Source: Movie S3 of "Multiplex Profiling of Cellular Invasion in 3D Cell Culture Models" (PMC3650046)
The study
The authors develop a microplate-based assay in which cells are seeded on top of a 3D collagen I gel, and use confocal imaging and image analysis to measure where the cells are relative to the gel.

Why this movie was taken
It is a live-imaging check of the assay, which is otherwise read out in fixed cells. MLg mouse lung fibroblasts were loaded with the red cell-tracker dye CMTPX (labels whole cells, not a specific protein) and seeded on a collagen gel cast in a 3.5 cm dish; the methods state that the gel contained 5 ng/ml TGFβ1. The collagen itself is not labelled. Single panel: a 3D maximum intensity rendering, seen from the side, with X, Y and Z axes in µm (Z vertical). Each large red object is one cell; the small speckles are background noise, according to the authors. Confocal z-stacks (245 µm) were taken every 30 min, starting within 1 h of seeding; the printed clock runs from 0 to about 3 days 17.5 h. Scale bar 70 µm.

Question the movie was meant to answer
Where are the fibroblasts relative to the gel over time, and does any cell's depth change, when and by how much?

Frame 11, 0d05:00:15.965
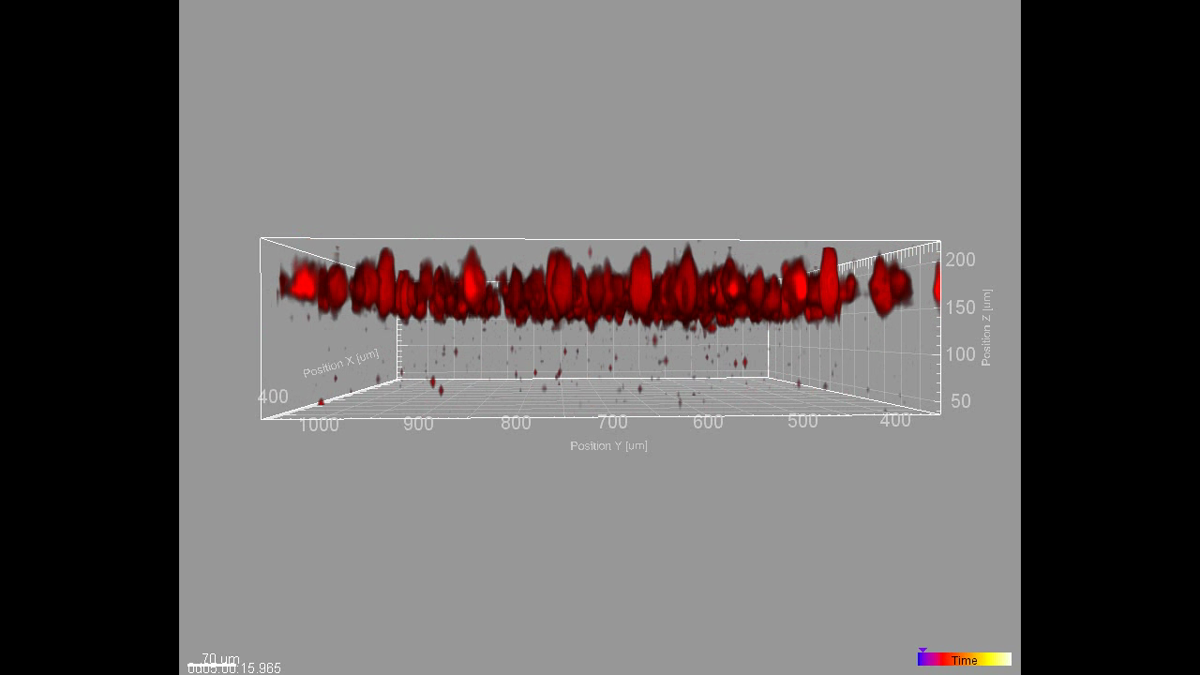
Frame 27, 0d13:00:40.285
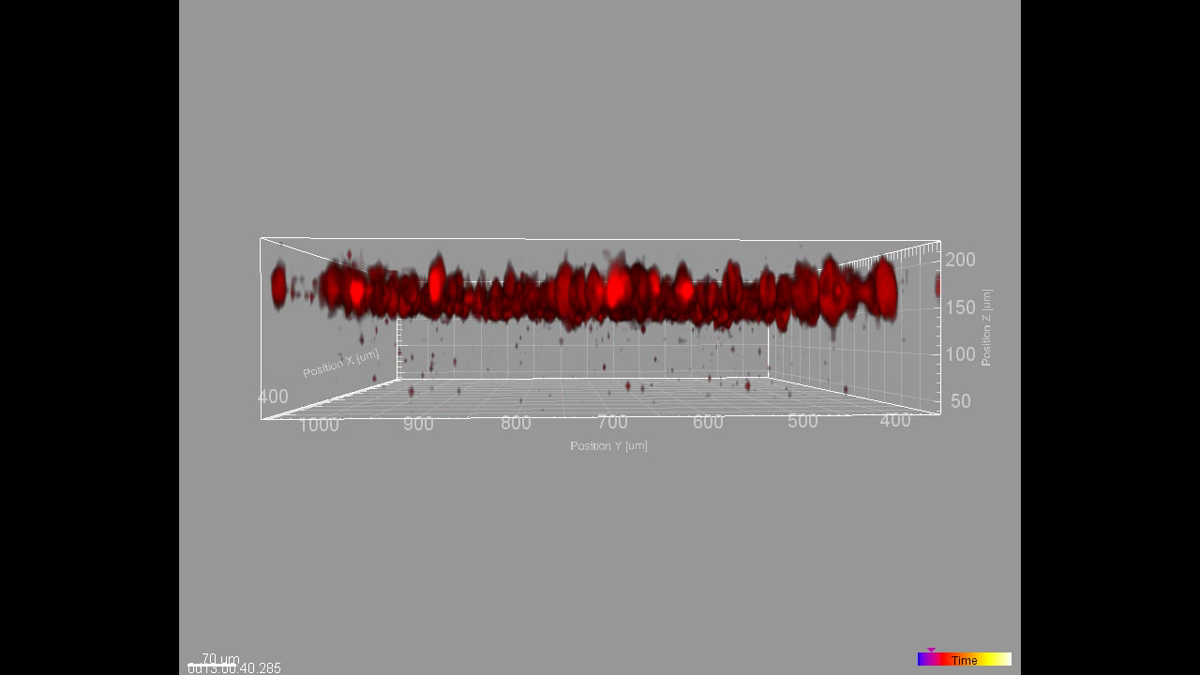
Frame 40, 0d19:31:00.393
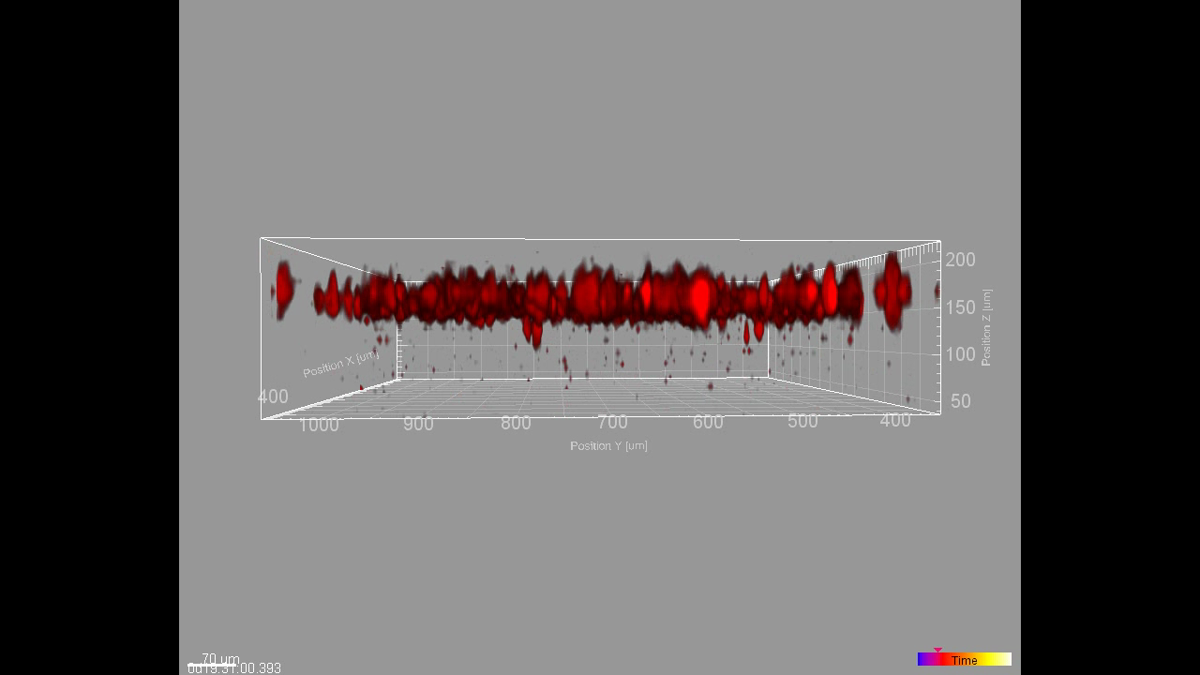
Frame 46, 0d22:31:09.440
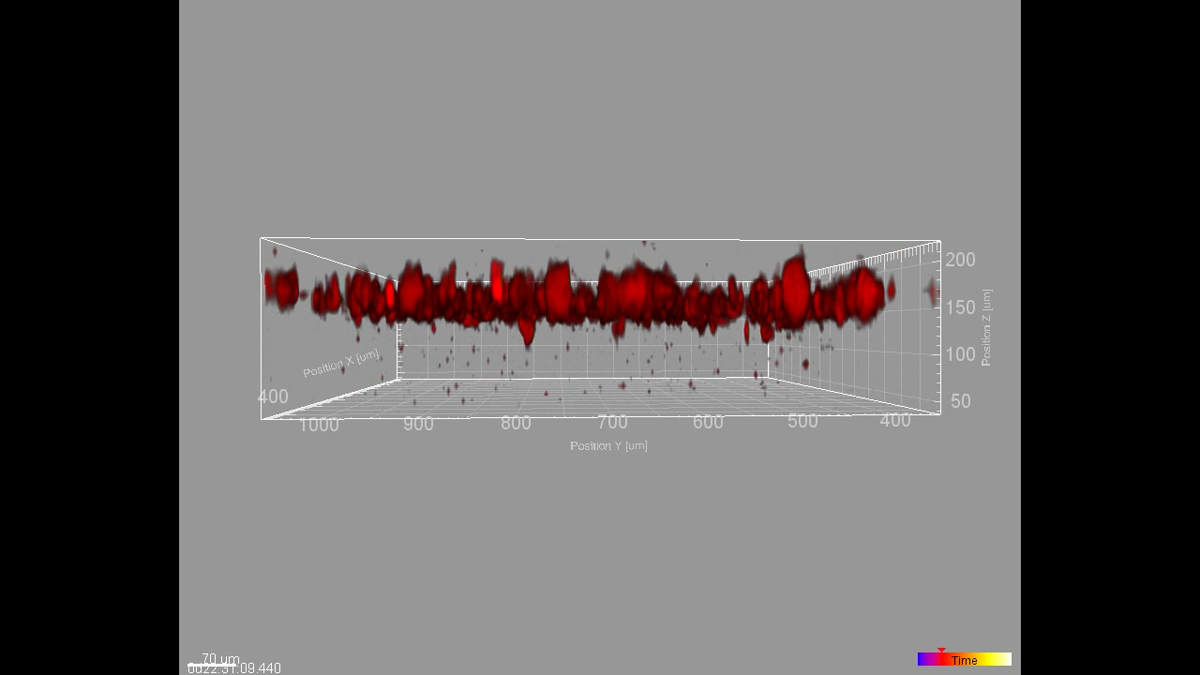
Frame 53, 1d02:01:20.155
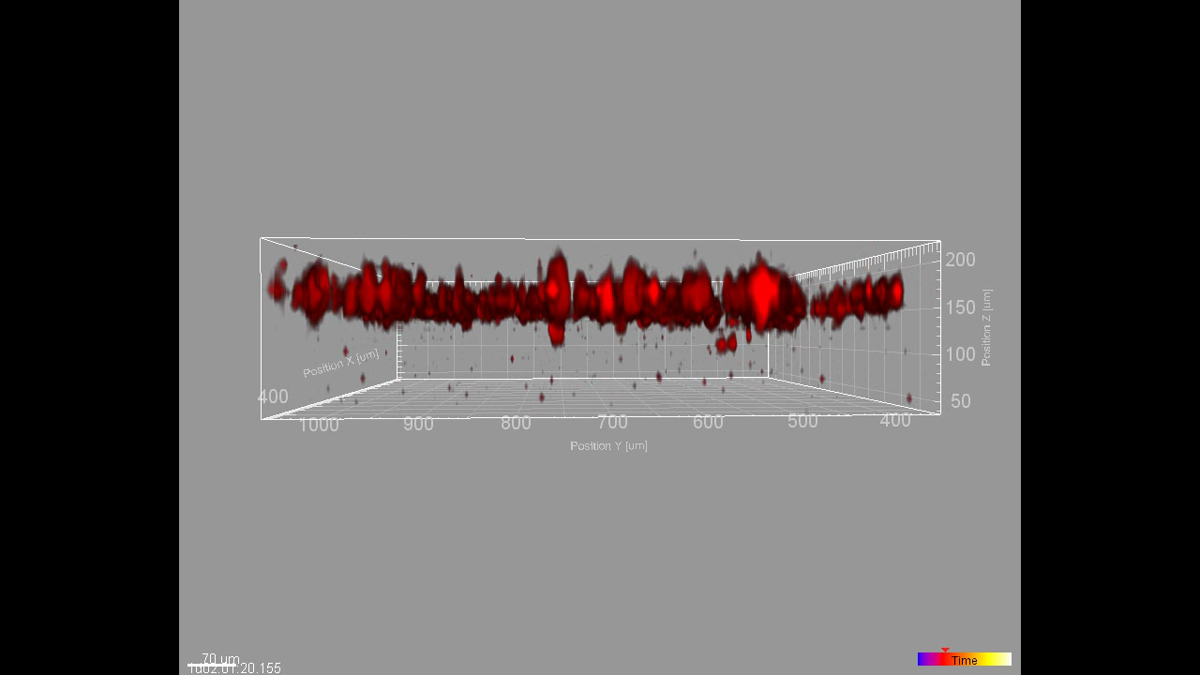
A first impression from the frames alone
The surface population may sink by up to about 30 µm while its lower edge looks almost steady. Frames: thin, dim bodies at the low-Y margin have little axial blur, so their mid-depth is readable against the adjacent Z axis. They lie near Z 170 µm at 5-13 h, about 165 µm around 1 day, 155-160 µm around 1d16:00-1d18:30, about 154 µm at 2d05:00-2d12:30, and 141-143 µm in most late frames. The layer's midpoint also falls by roughly 20 µm or more, while its lower edge moves only about 14 µm. Inference: fading CMTPX shortens the blurred outline and raises the apparent lower edge, which could mask a real descent. The notes repeatedly used the steady edge to exclude gel compaction or drift; this weakens that argument over days, though not for fast local events. Known: fibroblasts in TGFβ1-containing collagen can compact the gel. Counter-evidence: a body parked near Y 855-860 keeps Z 110-115 µm for two days, so descent would have to be confined to the upper gel or to the cells. The high-Y margin falls less consistently, and perspective adds several micrometres of error.

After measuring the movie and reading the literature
Whole fibroblast layer sinks about 20-27 µm
In one three-day recording, the whole sheet of lung fibroblasts on a collagen gel sinks by about 20-27 µm, so depths measured from the starting height probably overstate how far single cells burrowed below their neighbours.

What cannot be tested comes first: collagen is unlabelled, there are no beads, cell-free gel or inhibitor, it is one field of one movie, and before 37 h no in-gel marker excludes drift.

The first reader suspected that the fibroblast sheet sinks while its lower edge looks almost steady. The pixels support this. From 5-14 h to 80-90 h the layer's intensity centroid falls in 18 of 18 columns, by a median of 20.5 px. Thin pieces at the open low-Y margin, where perspective is bounded, go from about 169 to 142 µm. The centroid falls 26-27 µm at low Y and 21-23 µm at high Y, whatever the threshold. The high-Y thin pieces are noisier and twice go against the trend. The fall is general to about 52 h; afterwards only 12-14 of 18 columns fall per step.

Fading does not cause it: dimming early frames to 35% moves margin centroids less than 1 px and the centre the wrong way. Drift is only partly excluded. Between 37-45 and 45-52 h all 18 columns fall while two parked bodies in the gel stay within 0.1 px. But all six tracked bodies end lower, the parked two by about 3 px against about 8 px for the layer above them, and after 52 h the layer over one of them does not fall at all.

The steady lower edge has two causes: fading lifts it, as the reader proposed, and perspective compresses movement of back cells. A model with both predicts 30 px at the top and 12 at the bottom; 27 and 9 are measured. A steady lower edge therefore does not exclude slow compaction.

The paper shows the effect without naming it. In Fig. S2 the 0 µm plane empties while the 25 µm plane fills (by eye), and Fig. 2 shows a lower layer at 2d14h. The text speaks of single cells reaching 98 µm. If that zero is fixed, as the emptying suggests, about 20-25 µm is descent of the sheet (inference). Cells still go below the sheet, so invasion stands. The fixed assay measures from the lowest non-invading cell, so it is less exposed.

Why the sheet sinks is not shown. Upper-gel compaction is my preferred inference: anchored gels lose height under embedded fibroblasts (PMC6650198). Collective shallow entry, gel settling and some drift remain open. Movies S1 and S2 show one fixed cell and cannot test it.

This is a new case of known gel remodelling, useful as a caution for depth readouts.

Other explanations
Fading shifts the midpoint: rejected. Dimming early frames to 0.35 moves margin centroids under 1 px and the centre UP by 2.8 px, against the 18-24 px fall. 2%.

Stage/focus drift: rejected as main cause only for 37-52 h (2 of 2 parked bodies still while 18 of 18 columns fall). All 6 bodies end lower, so slow drift of up to about 3 px after 52 h is allowed, and drift before 37 h is untested. As main cause 12%.

Selective loss of upper cells: unlikely. Fig. S2's 25 µm plane goes from sparse at 10 h to well filled while the 0 µm plane empties (by eye). 6%.

Gel drying, settling or osmotic change without cell force: untested, no cell-free control. 10%.

Cells flattening after attachment: could lower the midpoint a few µm early; thin pieces alone still fall 27 µm, with height as covariate not removing the trend.

Perspective: adds 2-4 µm of error at the margin but cannot create the trend there.

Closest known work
Nearest opened: PMC6650198. Anchored fibroblast-populated collagen matrices lose height, about 2 mm to under 1 mm by day 5, by microscope focus and OCT; cytochalasin D reversibly inhibits it. Same: vertical compaction of attached collagen by fibroblasts. Differs: cells embedded, not on top; much larger change; no invasion depth. Left as new: the size of the sheet's descent in a top-seeded invasion recording, and its effect on depths counted from a fixed zero.

PMC1318462 (abstract only): TGF-β1 and serum augment contraction of floating gels with lung fibroblasts. Differs: embedded cells, floating gels.

PMC6702460 (passages opened): collagen contraction platform. Differs: embedded cells, no depth readout.

PMC4525140 (passages opened): later use of this type of assay by the same group; keyword passages gave no discussion of surface sinking.

Ten searches (last) found no paper correcting top-seeded invasion depth for this; they cover open titles and abstracts only.

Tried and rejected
1. Fading as cause of the midpoint fall: artificial dimming does not reproduce it.
2. Threshold choice: four thresholds agree.
3. 'Deep bodies never move': not kept. Two stay still from 37 to 52 h, but all 6 tracked end lower, by 0.5-7.1 px. Body A is noisy late (row SD 2-4 px).
4. First crude tracker of one body (lowest point 346 to 355 px): mixed with the layer and other bodies before about 41 h; replaced by centroid tracking.
5. Steady descent throughout: not kept. After 52 h only 12-14 of 18 columns fall per step.
6. Precise Z for deep bodies: not given, X position unknown.
7. Pixel coverage of Fig. S2: TIF not available to scripts; judged by eye.

